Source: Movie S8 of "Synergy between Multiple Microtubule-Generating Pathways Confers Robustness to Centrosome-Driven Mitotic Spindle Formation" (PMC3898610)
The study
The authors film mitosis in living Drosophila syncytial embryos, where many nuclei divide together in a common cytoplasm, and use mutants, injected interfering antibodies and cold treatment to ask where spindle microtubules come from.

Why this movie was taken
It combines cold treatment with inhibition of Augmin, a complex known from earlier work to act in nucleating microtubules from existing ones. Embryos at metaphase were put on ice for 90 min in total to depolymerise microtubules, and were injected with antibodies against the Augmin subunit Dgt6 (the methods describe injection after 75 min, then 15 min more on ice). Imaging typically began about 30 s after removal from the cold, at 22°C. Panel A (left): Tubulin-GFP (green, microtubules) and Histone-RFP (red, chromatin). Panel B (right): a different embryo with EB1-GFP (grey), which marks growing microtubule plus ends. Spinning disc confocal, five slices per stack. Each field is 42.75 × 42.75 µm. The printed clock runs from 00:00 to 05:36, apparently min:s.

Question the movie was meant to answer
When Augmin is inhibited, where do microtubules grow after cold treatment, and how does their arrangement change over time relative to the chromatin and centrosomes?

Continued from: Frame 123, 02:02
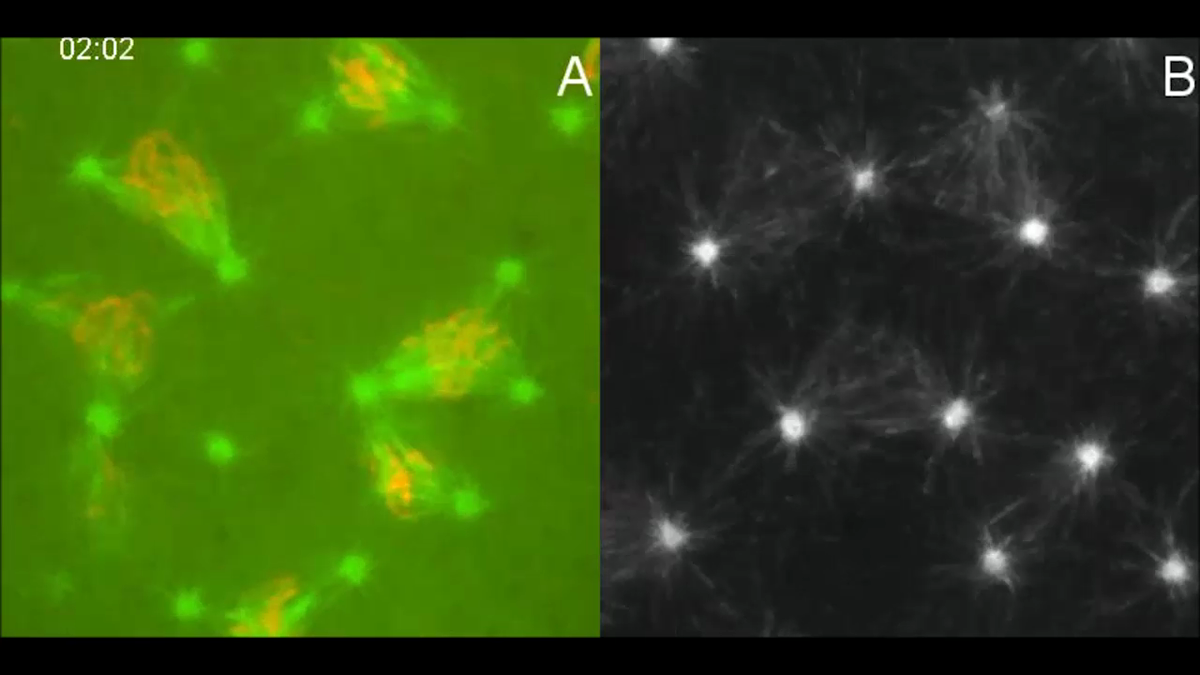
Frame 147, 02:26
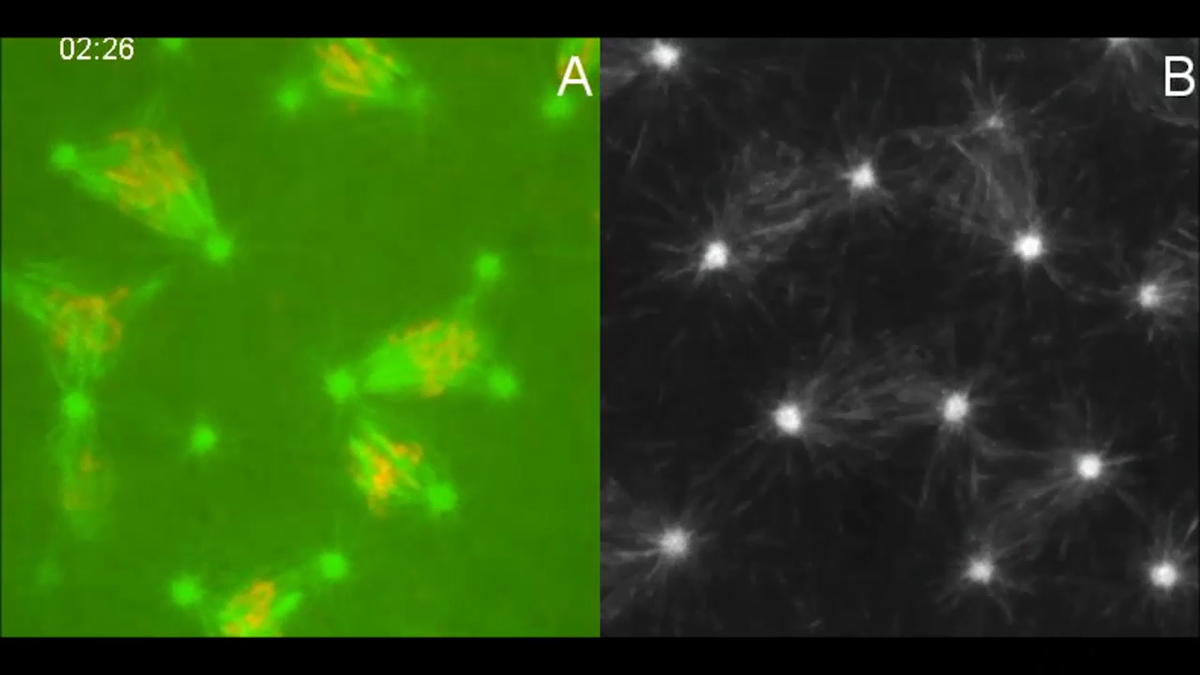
Microtubules are filling in the bipolar arrays and the irregular ones alike, while some pole pairs start to move. In panel A, the left-hand nucleus gains distinct Tubulin-GFP bundles from its lower centrosome from about 02:10, adding to fans from two other sides, so it now looks multipolar, although focus contributes. That centrosome also sends bundles into the nucleus below, so the two share it. In the right-hand nucleus the dominant fan becomes denser, while chromatin clears from its pole-side part and compacts toward the far poles. This may be early congression, but no metaphase plate has formed.

The lone centrosome away from visible chromatin keeps only short, sparse rays. Centrosomal nucleation alone therefore does not seem to build dense bundles; nearby chromatin probably stabilises microtubules through kinetochores or Ran-dependent factors, or adds local nucleation.

In panel B, EB1 fills the upper-left array more densely, and streaks build an array between two lower-right centrosomes. That pair moves apart by about 0.7 µm and the upper-right pair by 0.3 µm, while the upper-left pair closes by 0.5 µm. In panel A the lowest spindle shortens by over 1 µm. Outward and inward forces, or tilt, therefore act unequally on neighbouring spindles.

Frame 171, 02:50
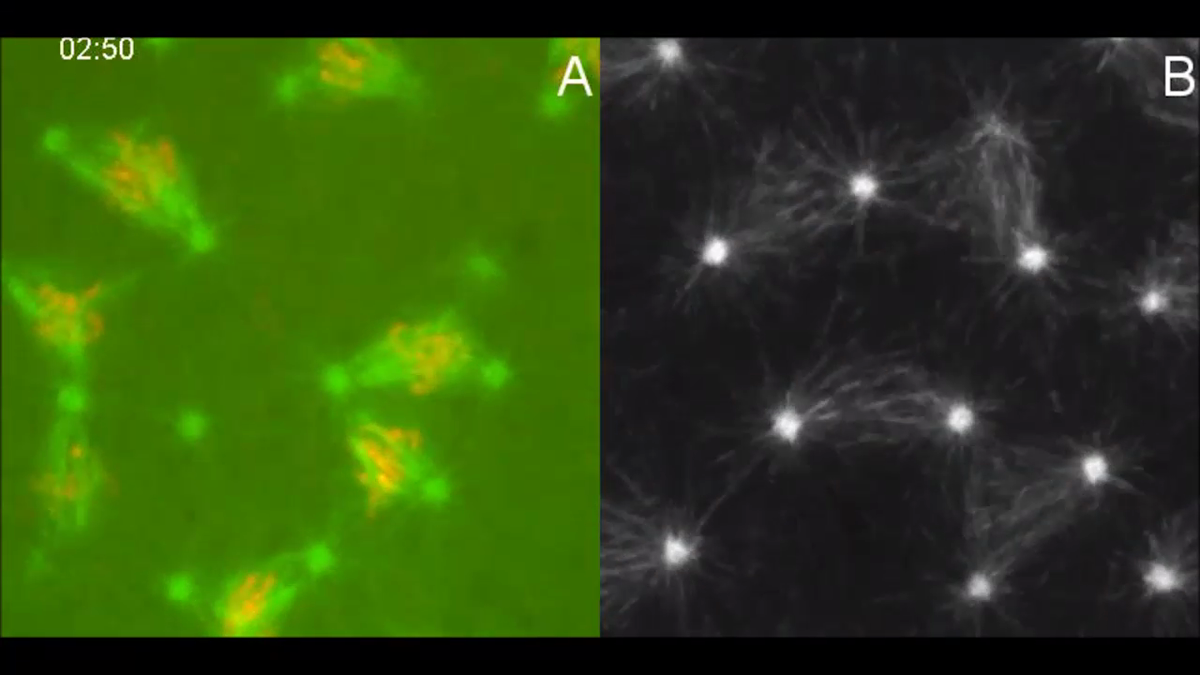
Microtubules are now ordering into spindle-like arrays, and one of these arrays is lengthening. In panel B, EB1 streaks in the upper-right array become denser and more parallel, running from one centrosome toward its partner. Plus ends are probably following bundled tracks, although bundling and antiparallel overlap cannot be resolved. The lower-right array fills in while its poles move apart by another 1 µm, to nearly 12 µm. Outward sliding on newly overlapping microtubules could drive this, but its lower centrosome dims, so tilt may contribute. Between the two central centrosomes, growth shifts from a diffuse dome to streaks along the pole axis around 02:42, then to curved pole-to-pole paths by 02:50, so the flattening noted at 02:26 was not lasting. No independent focus appears, but nucleation inside these arrays remains possible.

In panel A, the right-hand nucleus looks closer to bipolar: its third centrosome and connecting strand fade, and chromatin sits slightly nearer the midpoint of the other two poles. Other centrosomes dim too, so focus may explain the apparent loss. Its pole spacing is nearly constant, whereas the lowest spindle shortens by about 0.6 µm. Chromosomes remain tangled, without a metaphase plate, so order is improving while alignment lags.

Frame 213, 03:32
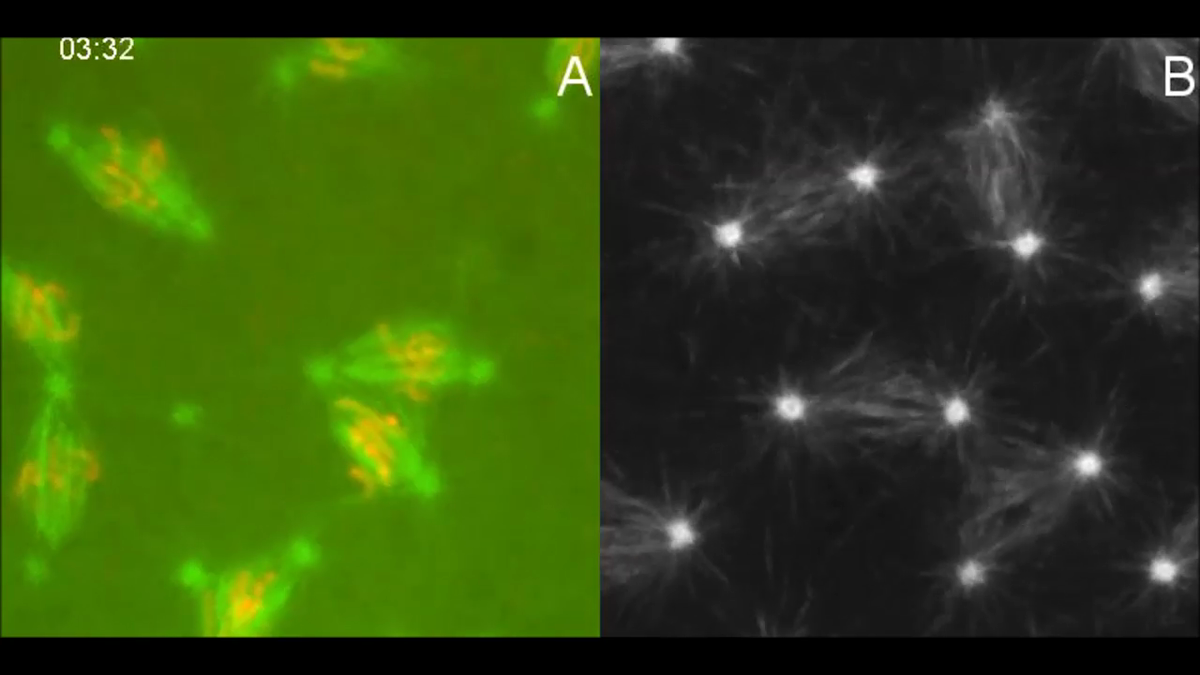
Centrosome-derived microtubules are being gathered into compact, pole-to-pole spindles. In panel B, EB1 streaks in the central array move from curved paths toward the pole axis from about 03:04, and by 03:32 most link the poles directly, with a weaker fan off-axis. The upper-left and upper-right arrays also narrow, and stray streaks between neighbouring arrays thin out. Crosslinking motors such as kinesin-5 and Ncd may be zipping microtubules together, while those left outside turn over. The upper-left poles close by about 1 µm; the central and upper-right pairs barely move.

In panel A, the lowest spindle shortens much more, its poles closing by about 2 µm on its chromatin, so inward movement is stronger in some spindles than others; tilt cannot be excluded. The upper-left spindle becomes more fusiform, and the lower-left nucleus gains distinct bundles flanked by chromosomes, although focus may contribute there. The right-hand nucleus now looks bipolar, its third centrosome gone from view. The lone centrosome still builds no bundles. Chromosomes remain tangled, without a plate: centrosomal growth can establish bipolarity here, but alignment lags.

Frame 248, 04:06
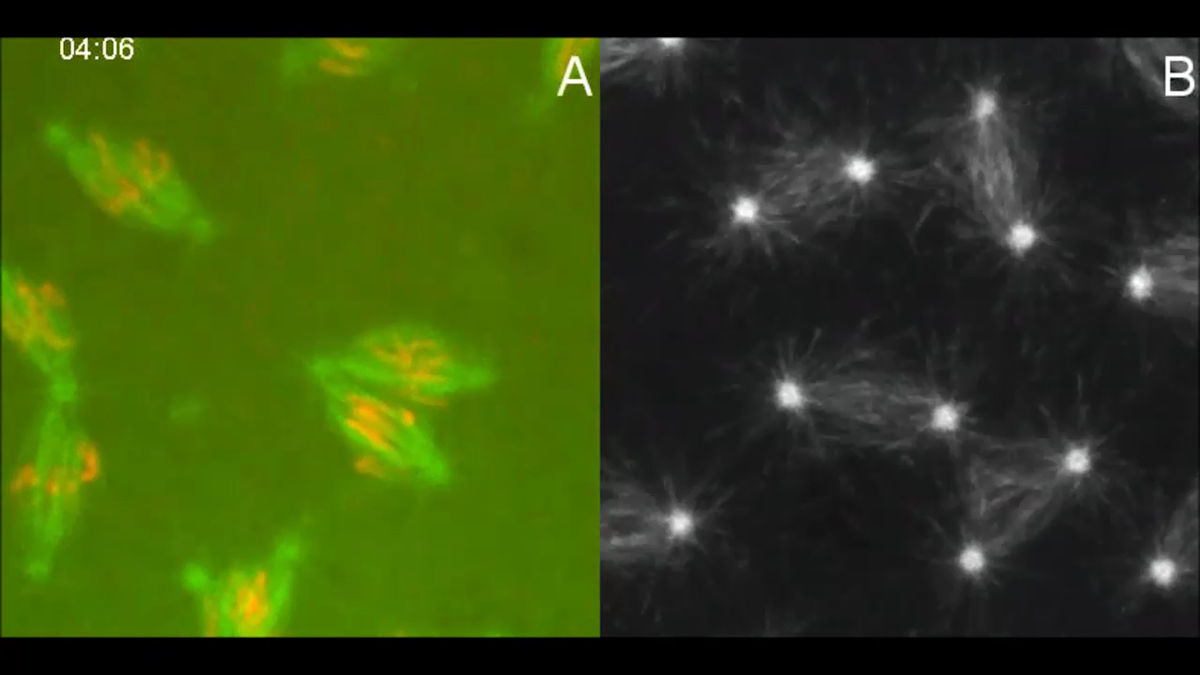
Spindle microtubules are filling in between the poles, but spindle geometry remains abnormal. In panel B, the central EB1 array changes from distinct axial streaks to a more even meshwork from about 03:50, with little change in overall width. Plus ends are still growing throughout these arrays, too densely to tell pole-derived microtubules from any nucleated inside.

The upper-left poles draw closer by almost 2 µm, mostly before 03:54, the lower-right pair by about 1 µm and the central pair by about 0.5 µm; the upper-right pair holds. Inward sliding by Ncd or tension from attached chromosomes could outweigh outward kinesin-5 forces, although spindle tilt could also shorten the projected distance.

In panel A, the lowest spindle shortens by about another 1 µm, to roughly 7 µm, whereas the upper-left spindle does not shorten. Tubulin-GFP bundles now clearly link the nucleus below the right-hand spindle to that spindle's left pole, so two spindles share a centrosome. Chromosome threads lie more parallel to this lower spindle's axis, suggesting attachment. In the lower-left spindle, chromosomes occupy a loose mid-spindle band, but no compact plate has formed. The lone centrosome fades with focus and is no longer informative.

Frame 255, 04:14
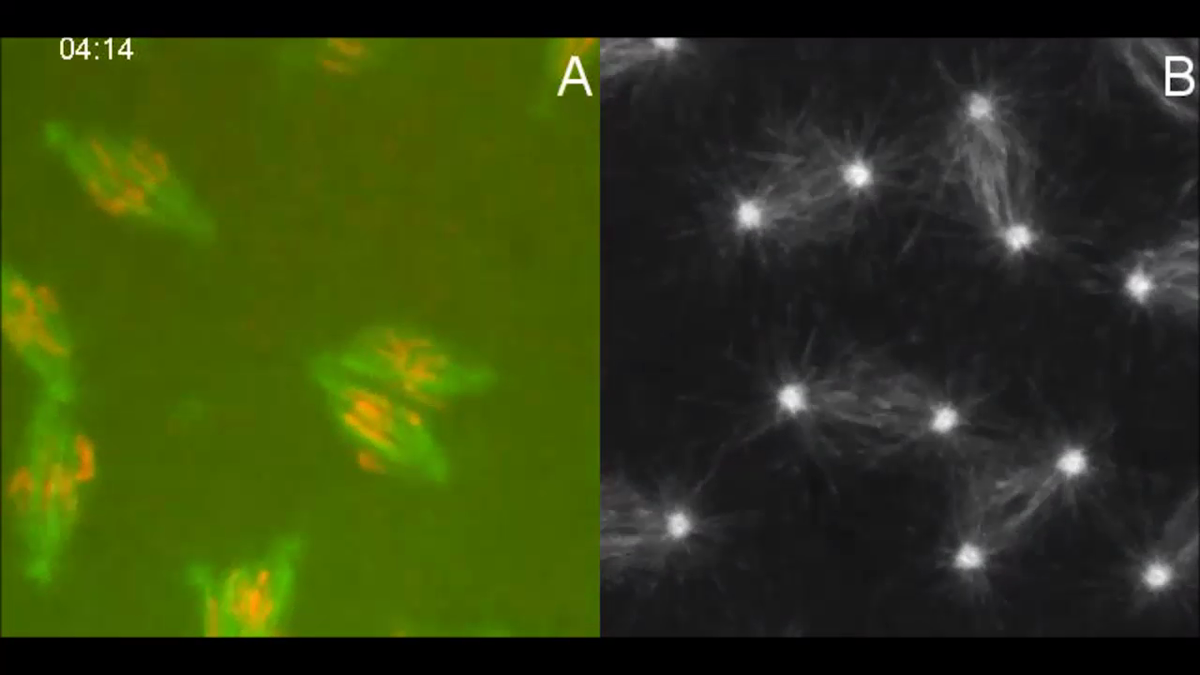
Plus ends keep growing inside the spindles while the overall architecture holds, so microtubules are turning over within an established framework. In panel B, EB1 in the central spindle breaks from an even meshwork into patchier, distinct streaks. The upper-right spindle resolves into separate strands converging on its lower pole from about 04:12, and by 04:14 the lower-right array is concentrated nearer its pole axis. Bundling could produce this, but so could microtubules passing through focus; the central spindle's earlier switching argues against reading it as lasting compaction.

Centrosomes still send out astral microtubules: by 04:14 a faint EB1 track spans much of the gap between the lower-left centrosome and the central spindle's left pole. Pole spacing changes by only about 0.3 µm or less, too little to establish further shortening.

In panel A, centrosomal Tubulin-GFP fades abruptly at 04:14 as the background also dims, so focus or detection is likelier than depolymerisation. The shared-pole spindles persist, and chromosomes remain loosely scattered without a tight plate.

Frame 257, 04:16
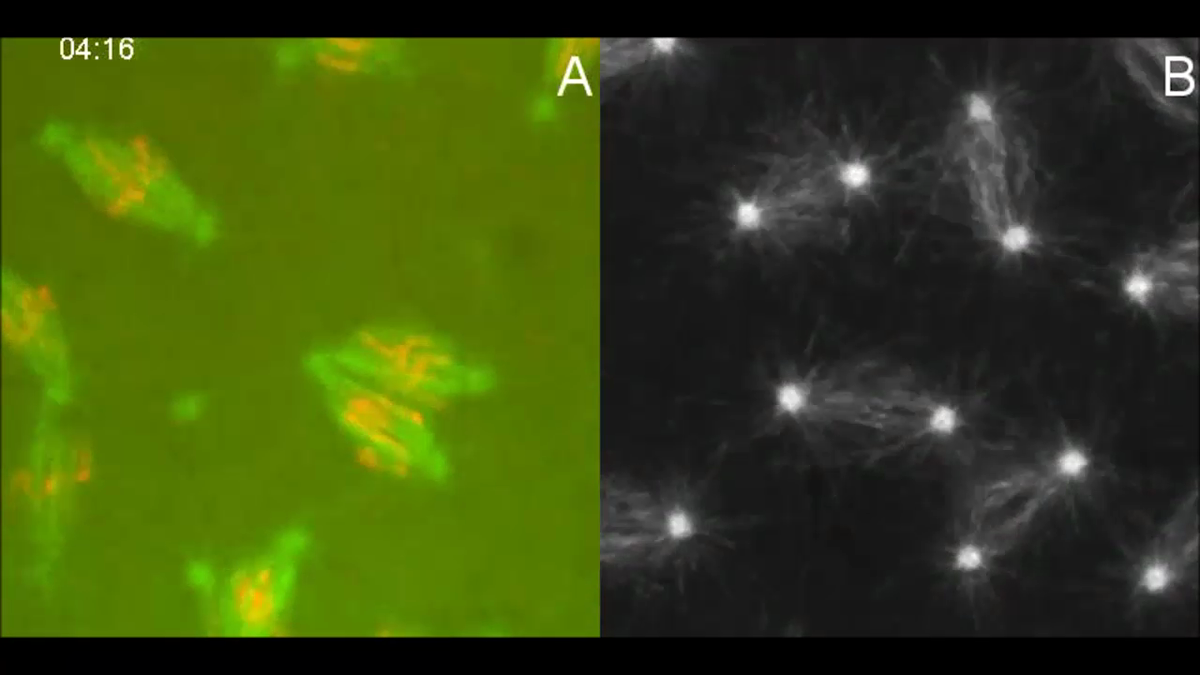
The spindles hold their architecture over these two seconds while their microtubules keep turning over. In panel B, the faint EB1 track between the lower-left centrosome and the central spindle's left pole is no longer distinct. Because EB1 marks growing ends, the microtubules there may have stopped growing, undergone catastrophe or left the focal plane, so the track was not a lasting link. EB1 streaks inside the spindles rearrange, but pole spacing is essentially unchanged.

In panel A, Tubulin-GFP at most poles and in the cytoplasm brightens together, supporting the reading that the 04:14 fading was not depolymerisation. The lower-left spindle dims instead, probably through focus.

The lone centrosome reappears, so it is informative again: it is a compact spot without dense bundles, while centrosomes beside chromatin anchor robust ones. This still fits chromatin-dependent stabilisation or local nucleation. Chromosomes remain scattered within the shared-pole spindles, without a tight plate.

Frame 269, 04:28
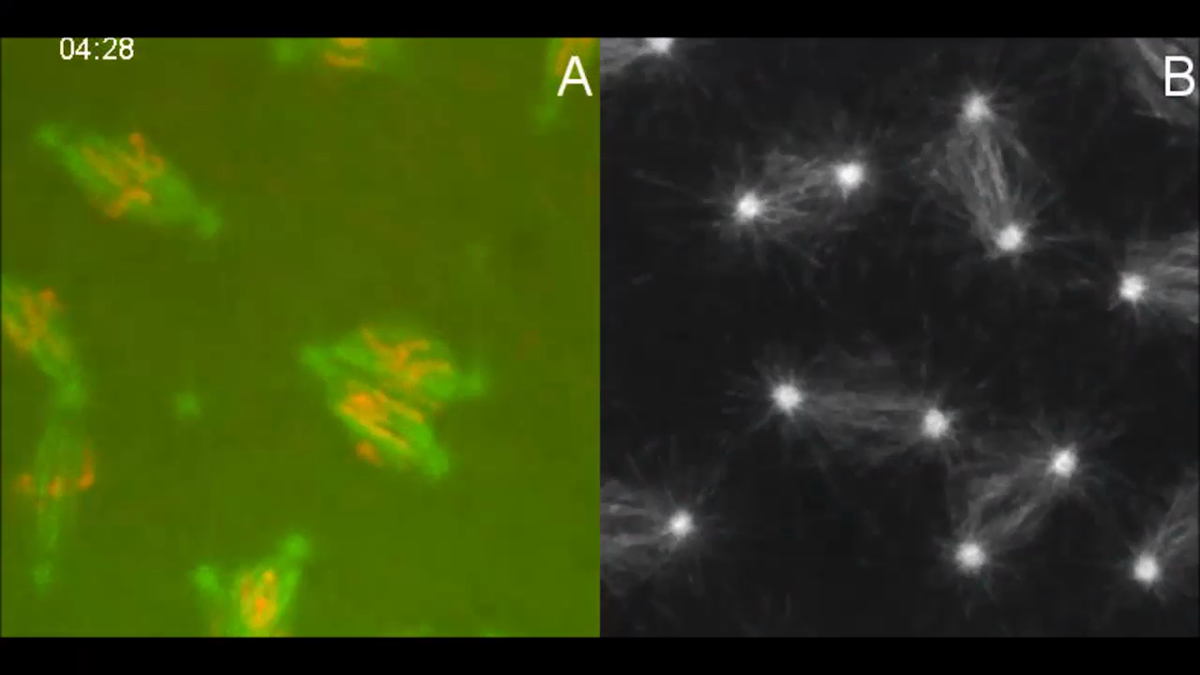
Plus ends keep growing within the established spindles, and their strands shuffle while two of the spindles continue to shorten. In panel B, EB1 in the lower-right spindle switches between a few strong streaks near 04:20 and a wider-looking fan from about 04:22, but the overall width of the array hardly changes, so this is turnover rather than lasting expansion. The upper-left array tightens slightly instead, as expected if bundling gathers its microtubules while the poles approach.

The lower-right poles draw about 0.5 µm closer and the upper-left poles about 0.7 µm, while the upper-right pair barely changes. This extends the earlier shortening of the same two spindles, consistent with inward forces exceeding outward sliding there, though tilt remains possible.

In panel A, the lower-left spindle's lower pole, faint at 04:16, is distinct again, so its bipolarity is clear once focus returns. Its chromosomes span a loose mid-spindle band, while those in the shared-pole spindles remain scattered. The lone centrosome still organises no bundles, and no anaphase separation is visible.

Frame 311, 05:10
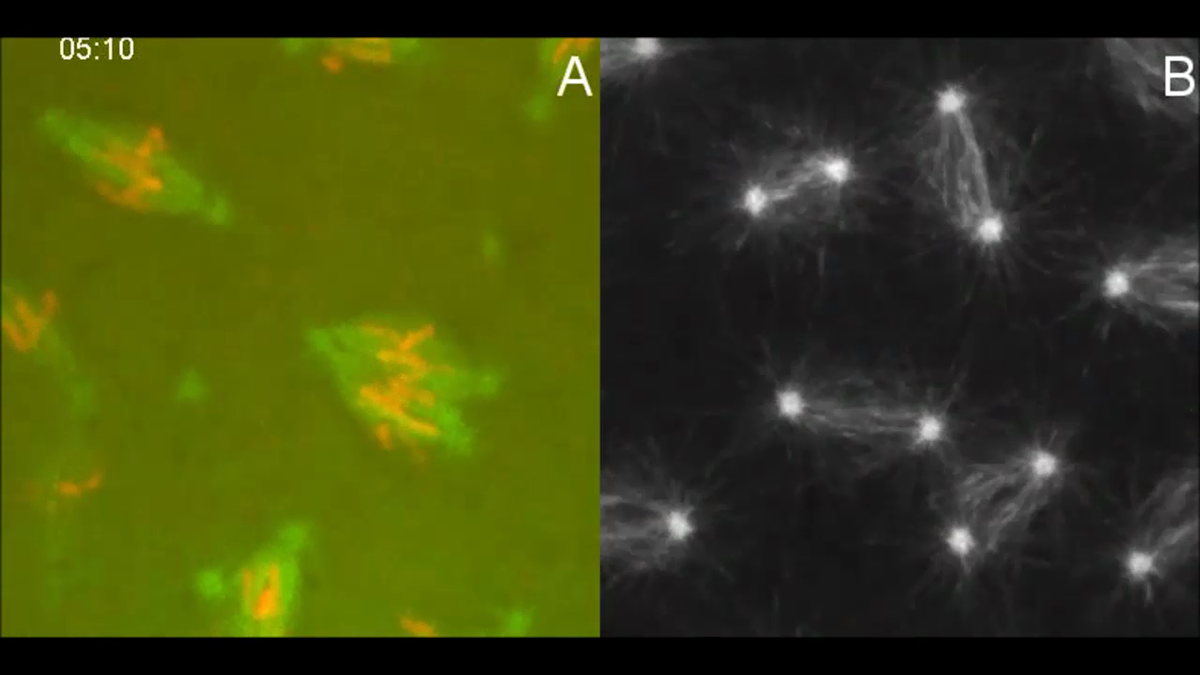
Spindles are now changing length in opposite directions as chromosomes start to gather between their poles. In panel B, the upper-left and lower-right pole pairs each close by about 1.3 µm, gradually over the interval, and the central pair by roughly 0.6 µm; the upper-right pair holds. EB1 meanwhile concentrates in a compact band between the upper-left poles, so plus ends keep growing as the poles approach. Inward Ncd sliding or chromosome tension may outweigh kinesin-5 there. Sparse bridging microtubules are not an obvious cause, because this shortening spindle has at least as much EB1 at its middle as the stable upper-right one. Both poles stay sharp, though tilt within the stack remains possible.

In panel A, chromosomes of the two spindles sharing a pole, separate at 04:28, merge into one ragged band facing the shared pole on one side and two poles on the other, suggesting a joint tripolar spindle. The upper-left spindle instead lengthens by nearly 1 µm while its chromosomes cluster nearer its middle, so outward forces can still win. Neither group forms a tight plate or enters anaphase. The lower-left spindle fades with its chromatin, probably through focus, while centrosomes away from visible chromatin still build no bundles.

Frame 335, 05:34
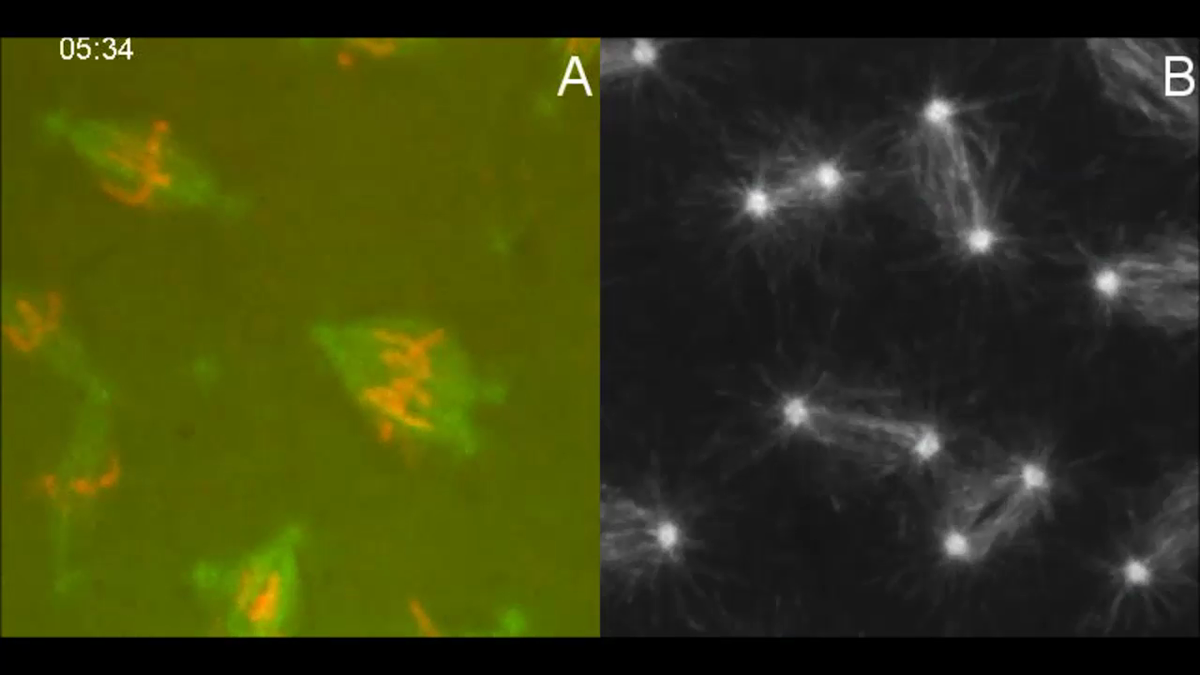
Inward forces still outweigh outward sliding in some spindles, although centrosomes keep feeding plus ends into them. In panel B, the upper-left and lower-right pole pairs each close by another 0.8 µm or so and the central pair by about 0.4 µm, while the upper-right pair holds. EB1 in the lower-right spindle remains split into two bands flanking a dimmer axial gap, a division present for more than a minute that has persisted as the spindle shortened. Chromosomes may occupy the gap, but there is no chromatin marker. Loose comets beside several spindles suggest incomplete bundling.

In panel A, the tripolar spindle persists with its chromosomes still in a ragged mid-zone band, and the upper-left spindle stays long rather than shortening. The lower-left spindle returns with its chromatin, supporting focus as the reason for its earlier loss, and its upper pole still links to the chromatin above, so that centrosome remains shared too.

More than five minutes into imaging, centrosomal growth has therefore built bipolar and multipolar arrays, but no tight metaphase plate or anaphase. This fits loss of Augmin amplification, though nucleation inside the arrays remains possible and no control is shown.

